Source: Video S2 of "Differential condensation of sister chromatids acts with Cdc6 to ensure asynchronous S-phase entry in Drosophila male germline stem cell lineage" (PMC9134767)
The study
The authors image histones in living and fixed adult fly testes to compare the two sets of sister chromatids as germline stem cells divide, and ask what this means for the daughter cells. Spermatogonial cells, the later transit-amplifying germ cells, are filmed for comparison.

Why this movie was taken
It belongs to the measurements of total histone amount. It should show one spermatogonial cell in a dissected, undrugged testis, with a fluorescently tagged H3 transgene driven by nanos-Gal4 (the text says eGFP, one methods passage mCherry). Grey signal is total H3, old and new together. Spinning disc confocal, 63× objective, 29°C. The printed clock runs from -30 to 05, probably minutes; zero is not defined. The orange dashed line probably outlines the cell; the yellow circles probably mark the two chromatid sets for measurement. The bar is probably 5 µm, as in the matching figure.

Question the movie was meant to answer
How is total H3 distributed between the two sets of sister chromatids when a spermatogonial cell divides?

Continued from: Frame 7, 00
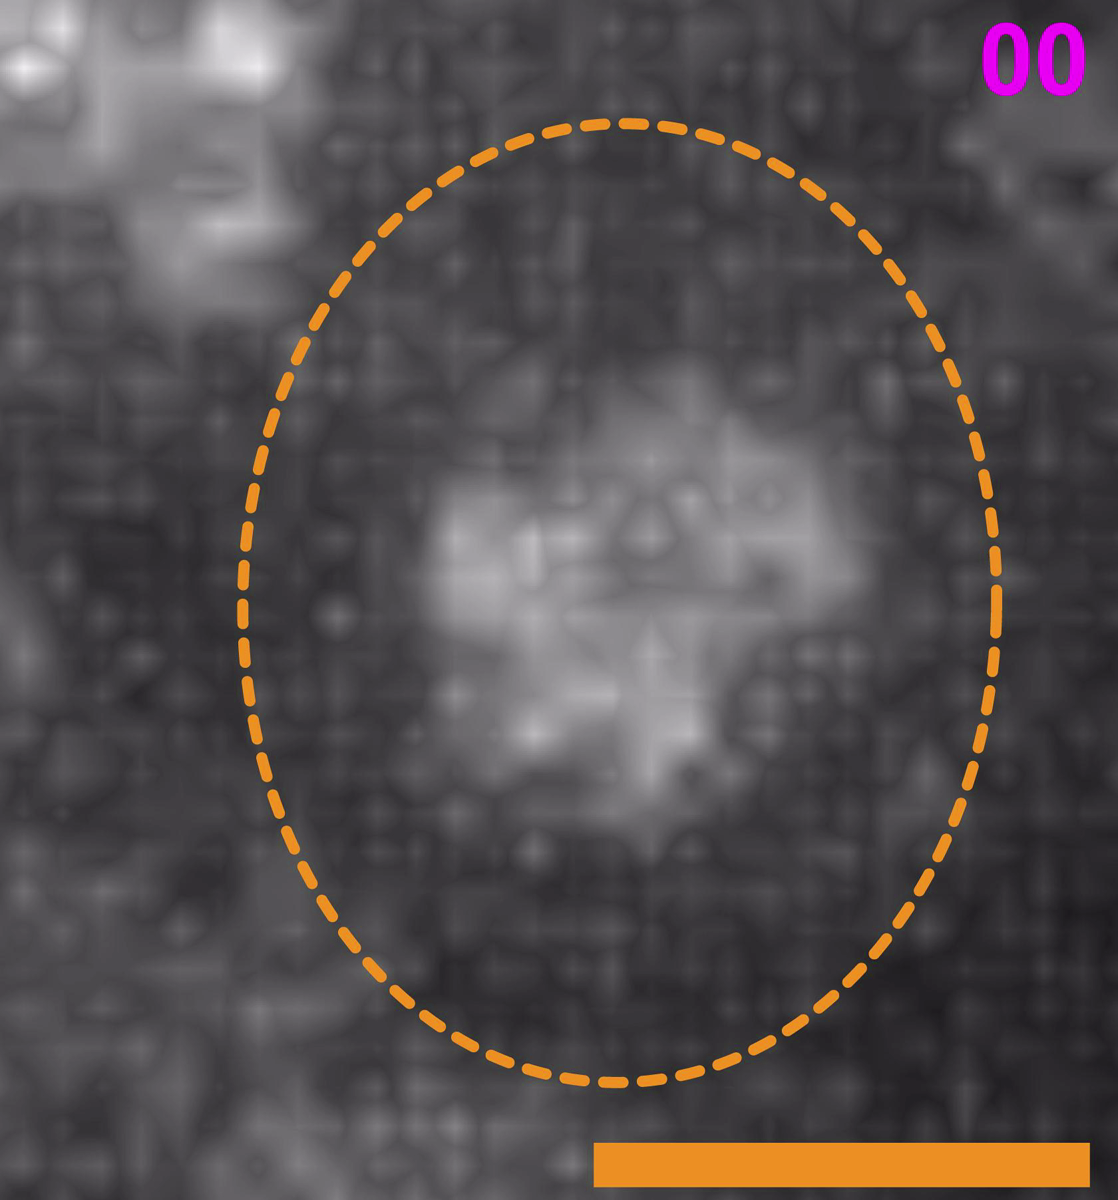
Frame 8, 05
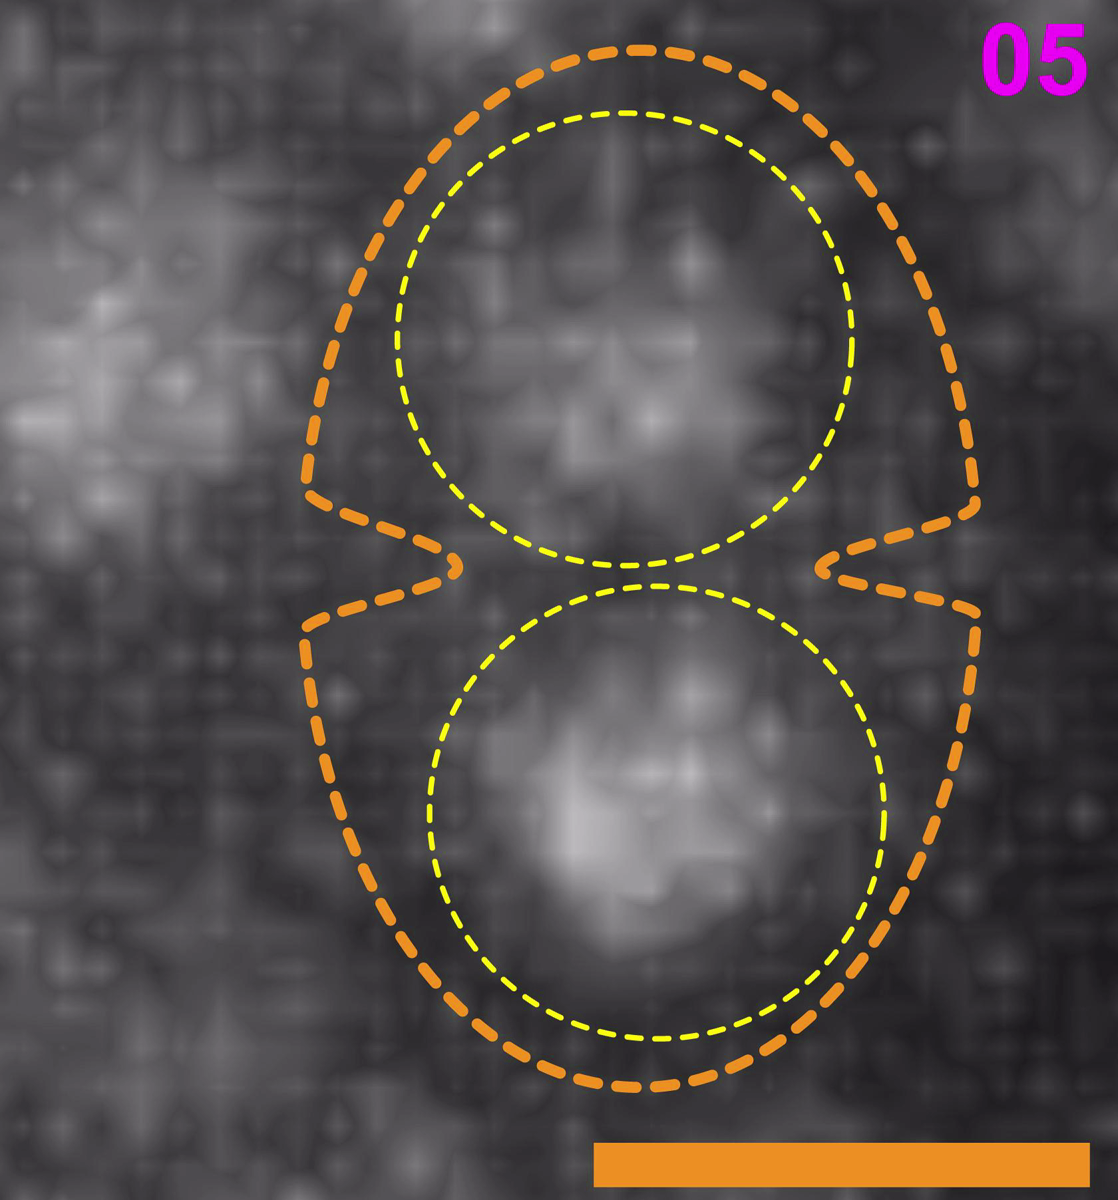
The spermatogonium has now split its chromatin into two sets, passing through anaphase since clock 00. Two H3-rich masses, each about 3 µm across, lie roughly 4.2 µm apart centre to centre if the bar is 5 µm, and H3 between them is at the level of the surrounding cytoplasm. Together they carry about 95% of the signal of the undivided set at 00, which supports division of that chromatin over a neighbouring nucleus drifting in. Separase has presumably cut cohesin, letting the spindle pull the sisters apart. The rounded masses suggest late anaphase or telophase, though the gap is short for an outlined cell about 10.5 µm long, as a tilted spindle or unfinished separation would give. The pinched outline is the authors' drawing; no membrane marker shows a furrow. Spermatogonia complete their divisions without full cytokinesis and stay interconnected [PMC10174566].

Plate formation and separation both fell between frames, so prophase at 00 now looks too early: prometaphase or an unresolved metaphase is likelier.

The lower set is brighter, by about 1.2 to 1.5 times in summed signal depending on the background subtracted, but the two occupy nearly the same area, so neither is clearly more compact. The neighbour beside the cell has changed from bright clumps to a dimmer, diffuse mass, so the section may have shifted as well. A tilted spindle putting one set out of focus could therefore cause the difference, and unequal total H3 cannot be concluded without summing signal through depth.

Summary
A spermatogonium must copy its chromatin, hold the sister chromatids together with cohesin, then release them to opposite poles. Tagged H3 marks the chromatin because it is packaged into nucleosomes, and the total signal includes recycled old and newly made H3. From -30 to 00 the cell kept one irregular, connected territory, 5 to 6.5 µm long if the bar is 5 µm. Its area stayed near 14-16 µm², about a fifth of the outlined cell, so no progressive compaction was seen and the chromosomes were probably already condensing at -30. The bright clumps changed arrangement, but tissue movement, turning and different optical sections could explain much of this. At -05 the chromatin formed three joined lobes around a dimmer centre, and a similar pattern was visible at 00. By 05 two H3-rich masses lay about 4.2 µm apart with no H3 above the surroundings between them, together carrying about 95% of the signal at 00, so anaphase had very probably occurred since then. Their rounded form suggests late anaphase or telophase. No metaphase plate was seen, and the spindle, cohesin loss and cleavage furrow were not labelled. Each daughter would be expected to continue in the same interconnected cyst.

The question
This movie answers the question only partly. Only the frame at 05 shows two probable sister sets; the frames from -30 to 00 show undivided chromatin, whose lobes cannot be assigned to sisters. Both sets carry substantial H3 and cover similar areas. The lower one is brighter, by roughly 1.2 to 1.5 times in this view depending on the background subtracted. That could be a real difference in total H3, but a tilted spindle or a change of focus would look the same, and the neighbour's changed appearance at 05 hints at a different section. Near-equal inheritance is expected: related work from the same laboratory found old and new H3 almost equal between spermatogonial sets, and total H3 comparable [PMC10174566]. It is neither shown nor excluded here. The published method sums background-subtracted signal through the whole stack, over 10-15 or more pairs [PMC9640340], which one displayed view of one cell cannot replace.

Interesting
1. The two sets differ in brightness but hardly in area at 05. One daughter might receive more H3, or one set might simply lie farther from the focal plane. I favour focus, with low to moderate confidence. Full-depth imaging of H3 with a DNA dye would separate histone amount from focus.

2. The H3-positive neighbour changed between 00 and 05 from bright clumps to a diffuse mass about 3.5 µm across, but the image edge cuts it off, so paired sets could not be seen. It may be a cyst sister dividing at the same time, a nucleus seen in a different section, or a cell of another cyst. My confidence is low for each. Marking the fusome and filming whole cysts would test whether these sisters divide together.

3. Three joined lobes around a dim centre appear at -05 and 00, just before separation. They may be condensed chromosomes, paired homologues, or chromosomes ringed around a spindle seen nearly end-on; the sets separating in the plane of view by 05 makes a fully end-on spindle less likely unless it turned. I am moderately confident only that they are condensed chromosomes. Labelling individual chromosomes and centromeres, with a spindle marker and sampling every 30 seconds, would identify them and catch the missing plate.

